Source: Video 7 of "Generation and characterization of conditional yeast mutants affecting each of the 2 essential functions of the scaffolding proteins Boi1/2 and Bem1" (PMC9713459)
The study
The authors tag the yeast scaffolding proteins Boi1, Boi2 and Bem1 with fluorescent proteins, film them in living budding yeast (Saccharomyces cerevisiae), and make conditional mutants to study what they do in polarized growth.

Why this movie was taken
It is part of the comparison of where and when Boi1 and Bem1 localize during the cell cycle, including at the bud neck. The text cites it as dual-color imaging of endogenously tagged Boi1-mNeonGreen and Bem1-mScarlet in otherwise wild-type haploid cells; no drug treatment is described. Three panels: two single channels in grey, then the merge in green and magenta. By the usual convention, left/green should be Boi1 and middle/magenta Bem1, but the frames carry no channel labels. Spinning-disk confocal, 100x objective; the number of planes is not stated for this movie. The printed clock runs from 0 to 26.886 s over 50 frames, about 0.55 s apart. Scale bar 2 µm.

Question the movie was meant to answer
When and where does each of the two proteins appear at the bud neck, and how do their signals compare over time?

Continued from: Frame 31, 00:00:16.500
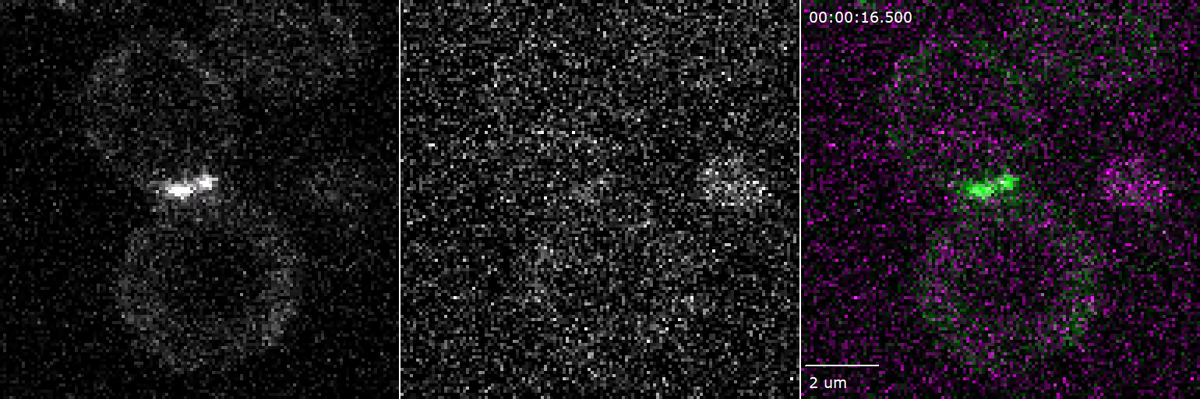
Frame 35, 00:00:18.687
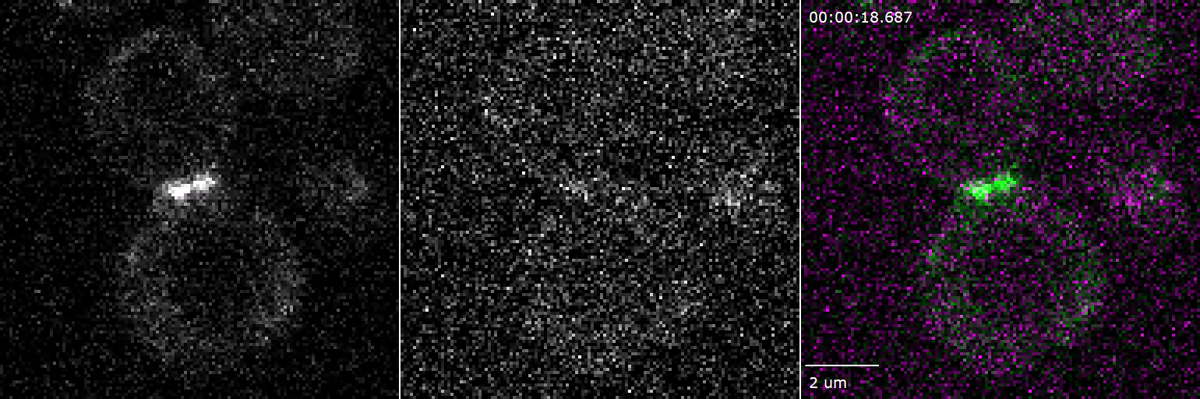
Bem1 shows well at the neck in every frame from 17.0 to 18.7 s, the steadiest strong run so far, which makes a real, sparse neck pool more secure. It starts as a compact, rounded cluster beside the neighbour-facing Boi1 spot, then at 17.6 s appears as two small excesses close to both Boi1 spots. A weak row across the neck follows, and by 18.7 s Bem1 is clearest over the other spot, as a short streak tilted across the Boi1 bar. Bem1 is therefore not restricted to the neighbour-facing side. Few photons from a steady pool along the whole collar would look like this, as could molecules exchanging along it; it does not show Bem1 crossing the neck.

Boi1 holds its span, its bridge fuller at 18.1 s, without narrowing.

The neighbour's Bem1 keeps its overall strength, gathered on the side facing the central cell with a paler centre. It has not returned to the far side where the first patch lay. Boi1 there looks more compact at 18.7 s, toward one edge of the profile, but this is a single frame.

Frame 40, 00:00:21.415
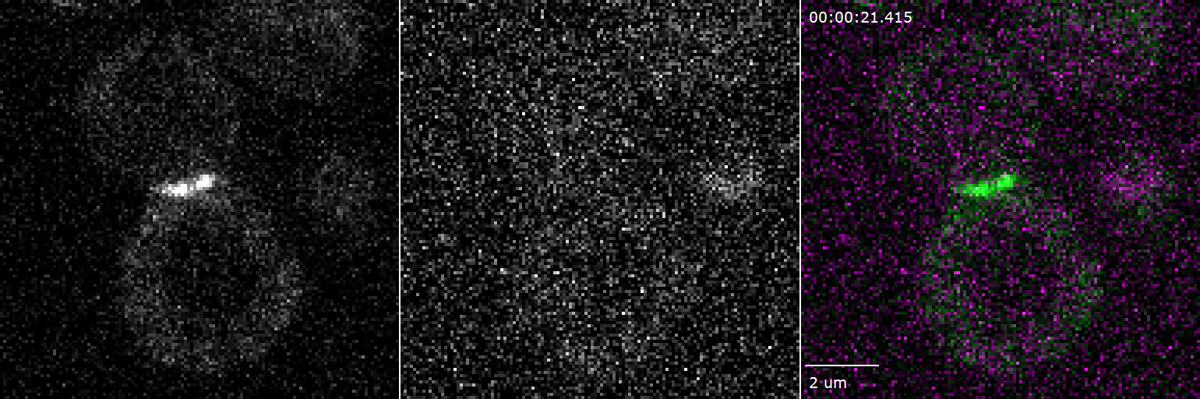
Bem1 stays detectable at the neck until 20.9 s, mainly over the Boi1 spot away from the neighbouring profile. It broadens into a faint band across the neck at 20.3 s, gathers again near that spot at 20.9 s, and is indistinct from the cytoplasm at 21.4 s. Its apparent favoured spot has thus changed during the movie, which fits molecules redistributing along the collar, though low photon counts could also shift the apparent position. One blank frame does not show departure.

Boi1 keeps its bar and span without narrowing. Its weaker signal around the larger cell body forms a band roughly 1 µm thick around a dark interior, too broad for membrane alone, so it probably includes cytoplasmic Boi1 excluded from a vacuole or the nucleus. At 20.9 s a distinct Boi1 spot also appears on the mother's cortex about 1.2 µm from the neck, on the side away from the neighbour, and is weaker but still visible at 21.4 s. Boi1 may be clustering there on the membrane, though a small tilt could also bring a standing cluster into view.

The neighbour's Bem1 stays gathered on the side facing the central cell until about 20.3 s, then looks flatter at 21.4 s; Boi1's compactness there at 18.7 s did not last.

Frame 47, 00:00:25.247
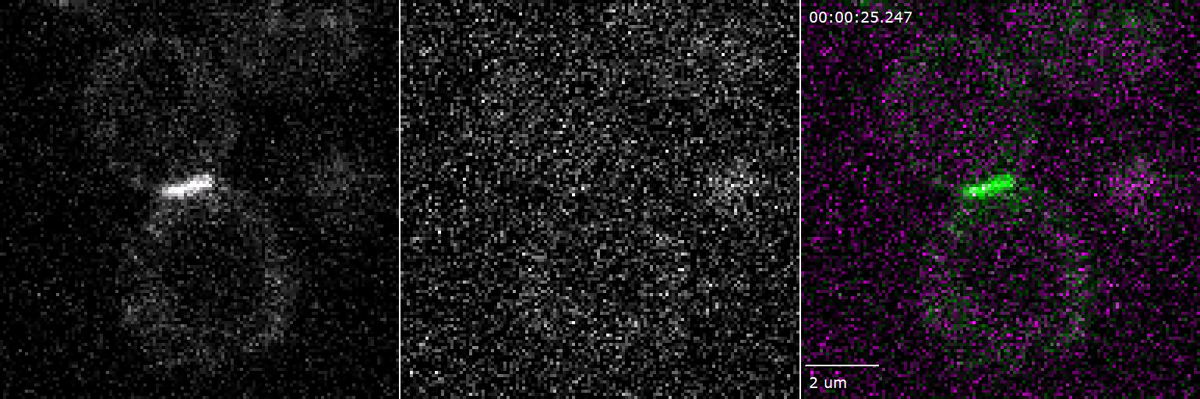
Boi1 now joins across the neck: from 22.5 s its two spots merge into a nearly continuous bar in each frame. The gap, about half as bright as the ends in the first 5 s and partly filled since, is now about nine-tenths as bright, so this completes a gradual change and is not flicker. The bar's ends do not move inward, so it is not evidence of constriction. Boi1 may be spreading onto membrane across the neck, or a slow tilt or focus change may be cutting the collar differently. The Boi1 spot on the mother's cortex near the neck persists, and another appears intermittently on the bud's neighbour-facing edge, clearest at 23.6 and 24.7 s.

Bem1 is back above the cytoplasm by 22.0 s, so the blank at 21.4 s was not departure. It lies near both Boi1 spots, then gathers at the neighbour-facing one by 22.5 s. At 23.1 s it forms a bright band along the Boi1 bar, among the clearest of the movie. It remains detectable until 24.7 s, then is indistinct at 25.2 s. A sparse Bem1 pool along the Boi1 collar explains this best.

The neighbour's Bem1 is diffuse through most of this interval, weakest at 23.1 s and somewhat more compact at 25.2 s, with Boi1 spread over the same small disc. The sharp core seen at first has not come back.

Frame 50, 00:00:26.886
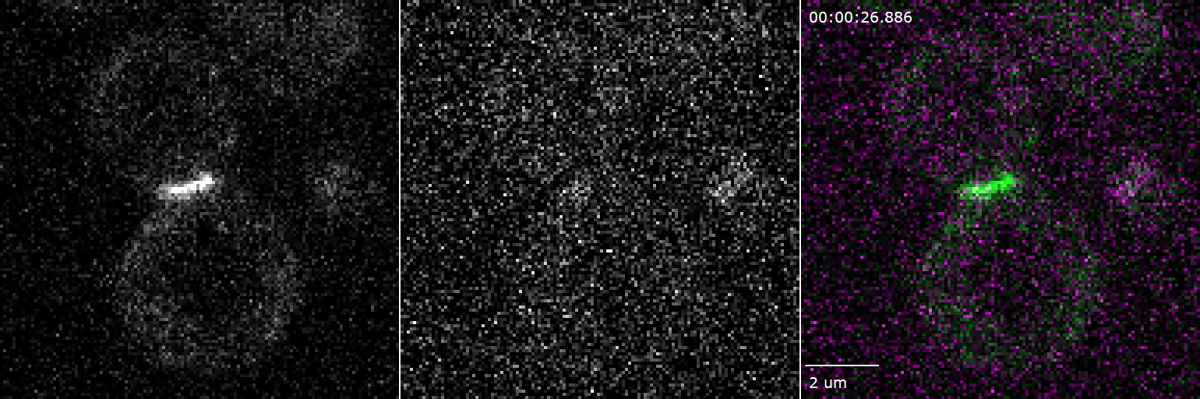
Bem1 is back at the neck within half a second of the 25.2 s blank and stays detectable to the end, so that blank was not departure either. At 25.8 s it forms a small cluster near the Boi1 end away from the neighbour, with a weak row along the bar. At 26.3 s it makes a faint band with the bar's tilt, and by 26.9 s a compact cluster over the half away from the neighbour. This fits a sparse Bem1 pool along the Boi1 collar, in which photon noise alone could account for most of the frame-to-frame change.

Boi1 keeps its full span. Its bar looks slightly patchier at 25.8 and 26.3 s, then more continuous again, but in all three frames the gap is much fuller than at the start. The Boi1 spot on the mother's cortex near the neck is still there. The neighbour's Bem1 broadens, then looks like an oblique streak in the last frame, well short of the brightness and compactness of the first 9 s. Part of that loss is bleaching, since Bem1 in the cytoplasm of the other cells has dimmed too.

Over 27 s Boi1 is thus held in place while Bem1 accompanies it much less conspicuously, and the neck's Bem1 has not dimmed along with the cytoplasm. Neither protein's arrival nor its final loss was captured, so their order remains unanswered.

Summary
Boi1 and Bem1 belong to the scaffold machinery that, from other work, focuses Cdc42 activity and secretion at growth sites and later at the mother-bud neck. Channel identities here follow convention.

Boi1 occupies the neck of a large-budded cell throughout the 27 s, alongside a fainter pool in both cell bodies that includes cytoplasm and small cortical spots. It begins as two spots about 0.7–0.8 µm apart, as expected for a sectioned ring or collar. The gap between them fills gradually, from about half the brightness of the spots in the first 5 s to about nine-tenths after 22.5 s. The bar stays about 1.3 µm long, so no constriction is visible. From 20.9 s a Boi1 spot also stands out on the mother's cortex near the neck.

Bem1 is much less conspicuous there, but it exceeds the cytoplasm from the first frame and in about nine frames out of ten. Its brightest bands match the Boi1 bar at 6.1, 15.4 and 23.1 s. Its frame-to-frame changes show no memory over half a second, so they are probably mostly photon noise on a standing pool. A small neighbouring profile, possibly a bud, holds a compact Bem1 patch with weaker Boi1 for about 9 s, which then loosens.

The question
The movie answers this partly. It shows where: Boi1 is concentrated across the neck in every frame, and Bem1 overlaps it as a weak pool, roughly two to three times the cytoplasmic level after removing background. Bem1 falls into the cytoplasmic range only in single frames (2.3, 10.5, 12.7, 21.4 and 25.2 s) and is back in the next each time.

It does not show when. Both proteins are present at the start and the end, so neither order of recruitment nor order of loss can be read. In other work Bem1 reaches the neck shortly before the actomyosin ring finishes closing, and depends on Boi1/2, themselves anchored by Nba1 and Fir1 (PMC7409549). Bem1's presence here therefore suggests late cytokinesis, though no ring marker confirms it. Boi1 is more conspicuous, but different fluorophores and noise prevent a molecular ratio, and the brightest Boi1 pixels are saturated.

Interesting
Bem1 at the neck keeps its brightness while Bem1 in the cytoplasm of all the cells fades by about 40%, so the neck-to-cytoplasm ratio rises from about 2.1 to 3.5. If the fading is bleaching, Bem1 may be accumulating at the neck during the movie. Leak of the steady Boi1 signal into the Bem1 channel, or fading autofluorescence in the cytoplasm, could mimic this; leak alone fits poorly, because Bem1 does not copy Boi1's filling of the gap. My confidence is moderate for the ratio and low for its cause. Single-tagged cells and longer filming through Myo1 ring closure would test it.

Boi1's two spots become a nearly continuous bar without its ends moving. It may be spreading onto membrane across the neck, but tilt or focus is as likely. My confidence is high for the change and low for its cause; z-stacks with Myo1 and septin markers would decide.

The neighbour's Bem1 leaves its first compact site after about 9 s and by 16.5–20.3 s gathers about 0.7 µm away, on the side facing the central cell, before becoming diffuse. Its total fades about as much as cytoplasmic Bem1, so spreading matters more than loss. The polarity cluster may be moving along the cortex, but the small profile also shifts by about 0.3 µm and seems to shrink, so a change of focal level could explain it. My confidence is moderate for the shift and low for its cause. Z-stacks with a membrane marker and a Cdc42-GTP reporter would test it.

